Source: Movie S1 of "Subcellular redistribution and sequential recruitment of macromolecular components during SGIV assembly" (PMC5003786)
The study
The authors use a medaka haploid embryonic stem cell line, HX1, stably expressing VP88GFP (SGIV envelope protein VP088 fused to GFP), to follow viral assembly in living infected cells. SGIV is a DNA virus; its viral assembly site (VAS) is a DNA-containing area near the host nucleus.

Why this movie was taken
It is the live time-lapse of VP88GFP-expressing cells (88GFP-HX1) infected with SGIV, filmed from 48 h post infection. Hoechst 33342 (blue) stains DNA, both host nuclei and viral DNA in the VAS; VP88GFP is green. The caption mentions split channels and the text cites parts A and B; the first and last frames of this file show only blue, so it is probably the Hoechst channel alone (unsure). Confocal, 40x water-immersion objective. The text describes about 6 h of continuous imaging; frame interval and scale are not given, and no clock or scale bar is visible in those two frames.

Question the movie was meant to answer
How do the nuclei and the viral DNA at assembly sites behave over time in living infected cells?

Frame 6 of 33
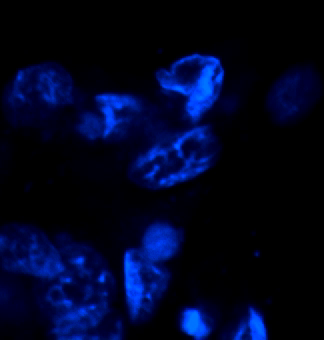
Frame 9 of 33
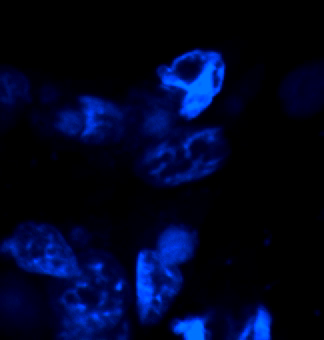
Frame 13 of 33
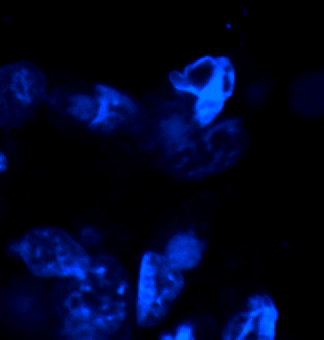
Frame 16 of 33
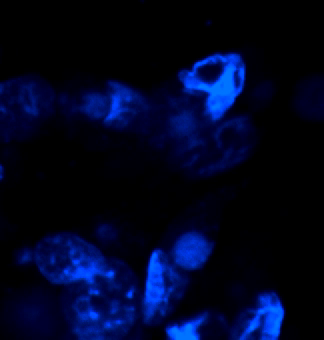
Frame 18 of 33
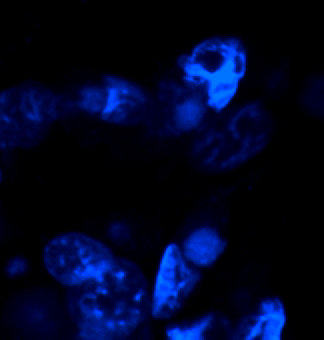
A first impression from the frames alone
A viral DNA body emerges from haze and brightens without clearly widening. Seen: only haze at frame 6, a faint round body by frame 9, a dip and diffuse look near frames 11-13, then a discrete body that becomes one of the clearest sites by frames 21-26 and stays. Inference: DNA may concentrate into a site of roughly set size, by replication or gathering, rather than a site growing from a point. Caution: the upper nucleus looks near display saturation from about frame 8, so its apparently smaller brightening is a weak focus control, and the dip shows focus or overlap contributes. The central nucleus's cell is also a possible owner.

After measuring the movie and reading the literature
A viral DNA body brightens and slightly widens
In the one infected fish cell where this can be followed, a patch of viral DNA beside the nucleus goes from haze to a distinct bright body and widens somewhat, an event the authors already show as a virus assembly site forming, and part or all of the change could be the site drifting into focus.

The test that would decide whether DNA accumulates here, signal summed through the depth of the body, cannot be run on a single-plane movie, and one measurement made on rechecking goes against accumulation. The claims below rest on 1 forming site in 1 movie.

Singapore grouper iridovirus gathers its DNA and proteins in a patch beside the host nucleus, the viral assembly site. The first reader saw one arise from haze and brighten without clearly widening, and suggested that DNA concentrates into a site of set size.

The appearance is real. After undoing the display colour table, the peak goes from 82 (frame 6, haze) to 125 (frame 9), dips to 109-111 at frames 11-12, and reaches about 219-230 by frames 27-33. Contrast over haze doubles, 81 to 173.

'No widening' does not hold. Full width rises from 22.8 to 26.6 pixels and the lower half-width from 11.0 to 16.6; the left edge stays put. Edge fits agree, 10.5 to 14.0 pixels, and recover known synthetic sizes. The body touches the upper nucleus late, so the exact gain is uncertain, and width slightly falls after frame 24.

Does it mean more DNA? Focus moved early: the upper nucleus came into view over frames 1-7 and the central nucleus lost more than half its signal over frames 6-13. After frame 13 the left nucleus/site pair is level while the body rises 132 to 228. But the adjoining upper nucleus's bright area grows from 1162 to about 1500 pixels and moves in step with the body (rho 0.74 for frame-to-frame steps), as shared movement through the focal plane would give. A simulated 2.8 µm sphere sliding about 1.5 µm into the plane also doubles in brightness and widens by about 13-30%. I put accumulation at about 0.5 and focus at about 0.4; neither is shown. Haze does not fall, so gathering from visible haze has no support.

The source paper already shows the event: Fig 5 marks this body as ongoing formation of the assembly site over 0:00-6:00, with VP88GFP brightening in it. Figs 2, 3 and 6 and the supplements add no measurement. Brightening with growth is known for mimivirus factories, and live brightening with fusion for vaccinia. What is left is only an uncontrolled size and brightness curve for one site.

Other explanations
1) A site already present moves into the focal plane together with its nucleus (about 0.4 as the main cause). For: upper nucleus came into view over f1-7 while the central and right nuclei dimmed; the dip looks defocused; after f13 the upper nucleus's bright area and the body rise and fall together (level rho 0.87, steps rho 0.74); a simulated 1.4 µm sphere moved from about 1.4-1.6 µm off-plane to its equator gains about 2x in brightness and about 13-30% in half-width with little change in edge blur. Against: left pair level after f13; upper nucleus's internal texture change between frames does not predict the size of the body's steps (rho 0.07), though this test has no positive control; nuclear condensation in a dying cell could also enlarge the bright area. 
2) Fixed-size concentration of DNA, the first reader's idea (about 0.05). Against: full, right and bottom widths increase. For: the left edge is flat.
3) Glare from the bright upper nucleus (below 0.05): the body is separate and compact, though the shared steps in a check mean some contribution late, where they touch, is not excluded.
4) Hoechst still loading (below 0.05): other nuclei and the old lower VAS do not rise in parallel.

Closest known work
Nearest: PMC5003786 (source, opened): same body and event, named VAS formation; it gives no size or intensity curve, so the only thing left is the measurement, on 1 site and confounded by focus. PMC1828621 (opened, passages): DAPI time course of mimivirus factories; total DNA about 7-fold in 8 h, factory size +50% at 5 h; same brightening with widening, different virus, populations stained at set times. PMC4985154 (opened, passages): live vaccinia factories, DNA label grows in intensity and factories coalesce; different virus and label, growth partly by fusion. PMC4698634 (opened, passages): electron microscopy of SGIV VAS, seen at 1-2 h and complete at 4-12 h; no live series. PMC6964908 (opened, passages): live vaccinia factory collisions and fusion. PMC12633886 (not opened, abstract only): phase-separating H5 promotes poxvirus factory assembly.

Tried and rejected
Free 2D Gaussian fit: contaminated late by the touching nucleus (jump at f24, base pinned at 0); its widths and integrals were dropped for sector fits and chords. Fixed-threshold area (about 2.4x) mostly reflects brightness. Old lower VAS as width control: tracking fails after f26. My first draft called the upper nucleus a level reference after f13; a check shows its mean is nearly level but its bright area rises with the body, so that argument is withdrawn. Caveat on a check: late (f27-33) some body pixels near the threshold could join the nucleus's area; before f26 the body's mean peak is at or below 200, well under the 235 threshold. Texture correlation of the upper nucleus (0.93-0.99 between frames) did not predict body steps. Template positions are approximate. Frame-to-figure time match by eye (roughly 12-15 min per frame, inferred). GFP judged by eye only. Two literature searches for a brightening, fixed-size factory found nothing closer.

